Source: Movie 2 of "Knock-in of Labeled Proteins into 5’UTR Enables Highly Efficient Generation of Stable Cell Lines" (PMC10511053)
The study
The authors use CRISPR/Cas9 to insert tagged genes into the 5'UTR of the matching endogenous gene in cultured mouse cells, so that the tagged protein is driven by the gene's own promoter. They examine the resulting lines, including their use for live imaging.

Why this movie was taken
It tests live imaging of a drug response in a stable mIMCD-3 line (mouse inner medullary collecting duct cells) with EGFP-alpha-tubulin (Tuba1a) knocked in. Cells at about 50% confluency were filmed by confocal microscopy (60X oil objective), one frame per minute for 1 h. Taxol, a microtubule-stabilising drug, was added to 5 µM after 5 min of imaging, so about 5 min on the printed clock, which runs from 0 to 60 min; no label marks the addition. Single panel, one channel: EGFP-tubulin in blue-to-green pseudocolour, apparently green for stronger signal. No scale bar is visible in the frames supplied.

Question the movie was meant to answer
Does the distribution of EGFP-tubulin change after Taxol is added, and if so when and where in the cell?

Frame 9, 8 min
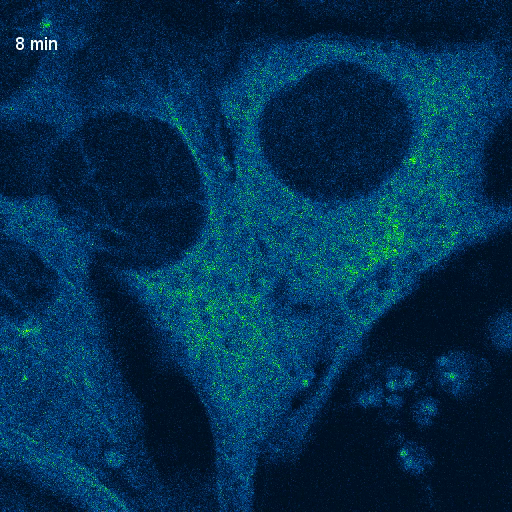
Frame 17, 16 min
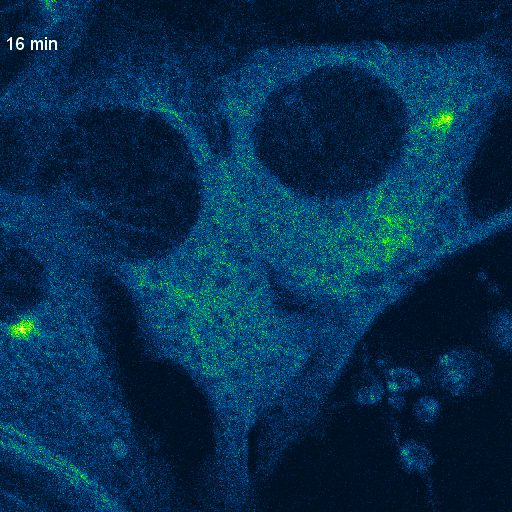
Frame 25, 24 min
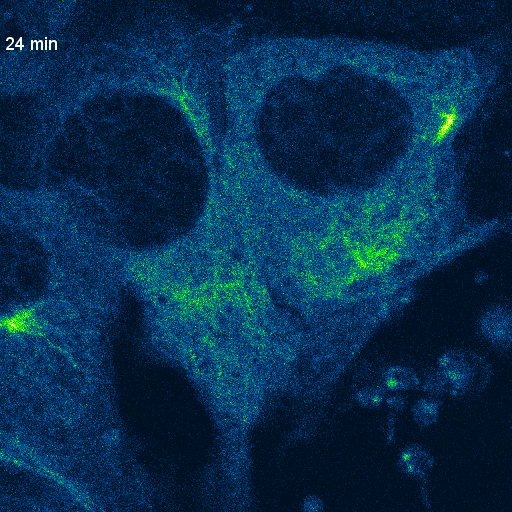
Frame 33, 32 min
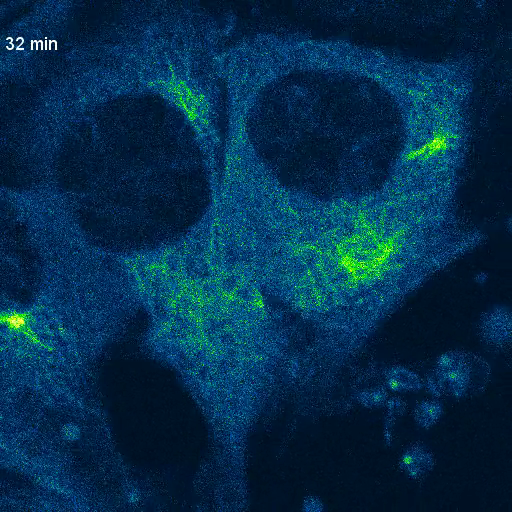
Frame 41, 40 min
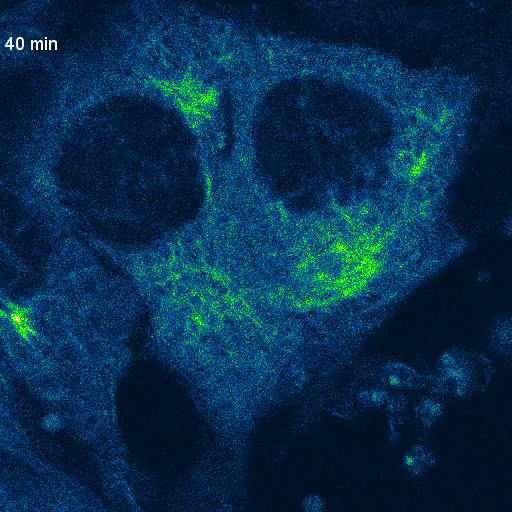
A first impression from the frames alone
The right focus moves outward, then reverses as it changes from spot to bar. Seen: the spot appears at the nuclear edge, moves out and up toward the cell margin until about 20 min, with a tail back to the nuclear edge at 13 to 15 min. The bar or bundle found there afterwards travels back down along the nucleus by roughly half a nuclear width by about 58 min. The reversal falls near the spot-to-bar change. The nucleus moves much less, so whole-cell drift does not explain it fully. Inference: pushing by fibres growing against the nucleus could move it out, and later motors, actin flow or margin retraction could bring it back. Identity is uncertain after it frays at 35 to 40 min.

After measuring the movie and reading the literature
Taxol-lit centrosome slides outward, then comes back
After Taxol, one of three bright microtubule foci in view (labelled the centrosome by the authors) moved about 6 micrometres from beside the nucleus toward the cell edge in 10 minutes and then came back, but the start of the return is largely the cell edge closing in.

Three limits come first. Only 1 of 3 foci in this movie goes out and back. No vehicle movie, centriole marker or inhibitor exists, so neither Taxol's role nor any force can be tested. And the moment of reversal depends on the reference chosen.

Taxol was added at about 5 min to mouse collecting-duct cells with tagged tubulin. In the right cell a bright point beside the nucleus emerges from background at 8 min and is secure by 10-11 min. The authors arrow it as the centrosome.

Its path is real. Relative to the nuclear centre it moves about 6 µm from 8 to 18 min, from radius 81 to 124 px, with a burst at 11-13 min partly along the nuclear edge. It then reverses at 18 min with every filter tried, as it becomes twice as long as wide. Debris barely moves and the nucleus shifts only about 5 px on each leg to 33 min. The object is continuous from 14 to 33 min; afterwards it frays and the later descent follows a bundle.

The 18 min turn is less special than it looks. From 18 to 24 min the gap between nucleus and cell edge shrinks from 81 to 55 px, and within that gap the focus still moves outward, from 0.56 to 0.68. It falls back to about 0.5 or less only after 28 min, when the gap widens again. So the first part of the return is mostly the edge closing in, and the match with the spot-to-bar change is not independent of that. The later return needs another cause. A nuclear notch and the lower microtubule mass drift clockwise too, suggesting a shared turn, but nuclear texture does not confirm rotation.

Pushing against the nucleus is weakly supported: a tail reaches the nuclear edge and the nucleus shifts slightly away, but the facing outline bulges rather than dents.

The left-edge focus makes no such excursion. The top-left focus brightens at the same time and leaves the field, so it cannot be scored. Movie 1 has no tubulin.

The paper reports assembly around centrosomes, not movement, in the text and figure examined. Peripheral centrosomes in micromolar taxol are known from T cells. Nine literature searches found no live outward-then-back path, which is weak evidence of absence. What is left is a modest single-cell track.

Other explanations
1. Fibres growing against the nucleus push the focus out (first reader), about 20%. For: tail to the nuclear edge at 13-16 min; nucleus shifts about 4.5 px the other way. Against: the fastest step is largely along the nuclear edge; the nuclear edge facing the focus bulges outward rather than dents.
2. Dynein or actomyosin moves it, about 25%. For: steps of 1.4-2.2 µm/min. Against: nothing in the movie tests it.
3. Stiffened or lengthened microtubules favour a peripheral centrosome (PMC2586653), about 25% for the outward leg; overlaps with the best explanation. Against: the left-edge focus does not do it, and the displacement is not kept.
4. Spontaneous wandering unrelated to Taxol, about 30%. For: 1 of 3 foci, no vehicle movie, no track before 8 min. Against: nothing decisive.
5. Different objects or a z shift, about 15% before 33 min, about 50% after. For: single plane, fibres overlie the nucleus late, bundle frays. Against: continuous steps from 14 to 33 min.
6. Tubulin-coated Taxol crystal (PMC2194920), about 5%. Against: perinuclear site, frays and branches; a focus at the top-left site is already visible at 0 min, before the drug.
7. Stage drift, under 2%.
Percentages overlap because rivals 1-4 address the cause and 5-7 the reality of the path.

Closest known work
Nearest, opened: PMC2586653. In Jurkat cells on a stimulatory surface, 1 µM taxol raised peripheral centrosomes from about 14% to 79%. Same: micromolar taxol and an off-centre centrosome. Different: T cells, positions after preincubation, no path over time, displacement kept. Left as new: only a live track in one epithelial cell, with a return and a spot-to-bar change.
PMC10511053 (source, opened): same focus, called centrosome; no motion reported in the passages read.
PMC2194920 (opened): Taxol crystals coated with tubulin mimic asters and bundles.
PMC7348834 (opened): review of centrosome centring and shifting; passages returned did not cover taxol.
PMC12863304 (opened): 5 nM paclitaxel for 16 h gives perinuclear rings with no single obvious MTOC; no early tracking.
PMC12024656 (abstract only): centrosomes deform and fracture in motile cells.

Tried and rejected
Stage drift: rejected. Filter-dependent tracking: rejected, same minute at four widths. Registration to nuclear centroid: reversal stays. Registration to the nuclear notch: angular reversal vanishes, radial stays; notch unreliable after about 46 min, not backed by texture. Registration to the nucleus-margin gap: the 18 min turn vanishes, a later return at 28-30 min stays. Radial margin distance in the nuclear frame failed (threshold caught the nuclear rim) and was replaced by row-wise margins. Block displacement near the focus was mostly too weakly correlated to use. Automatic top-left tracking failed because it locked on the printed clock; that focus was judged by eye. Tracking before 8 min failed: peaks were at background level.

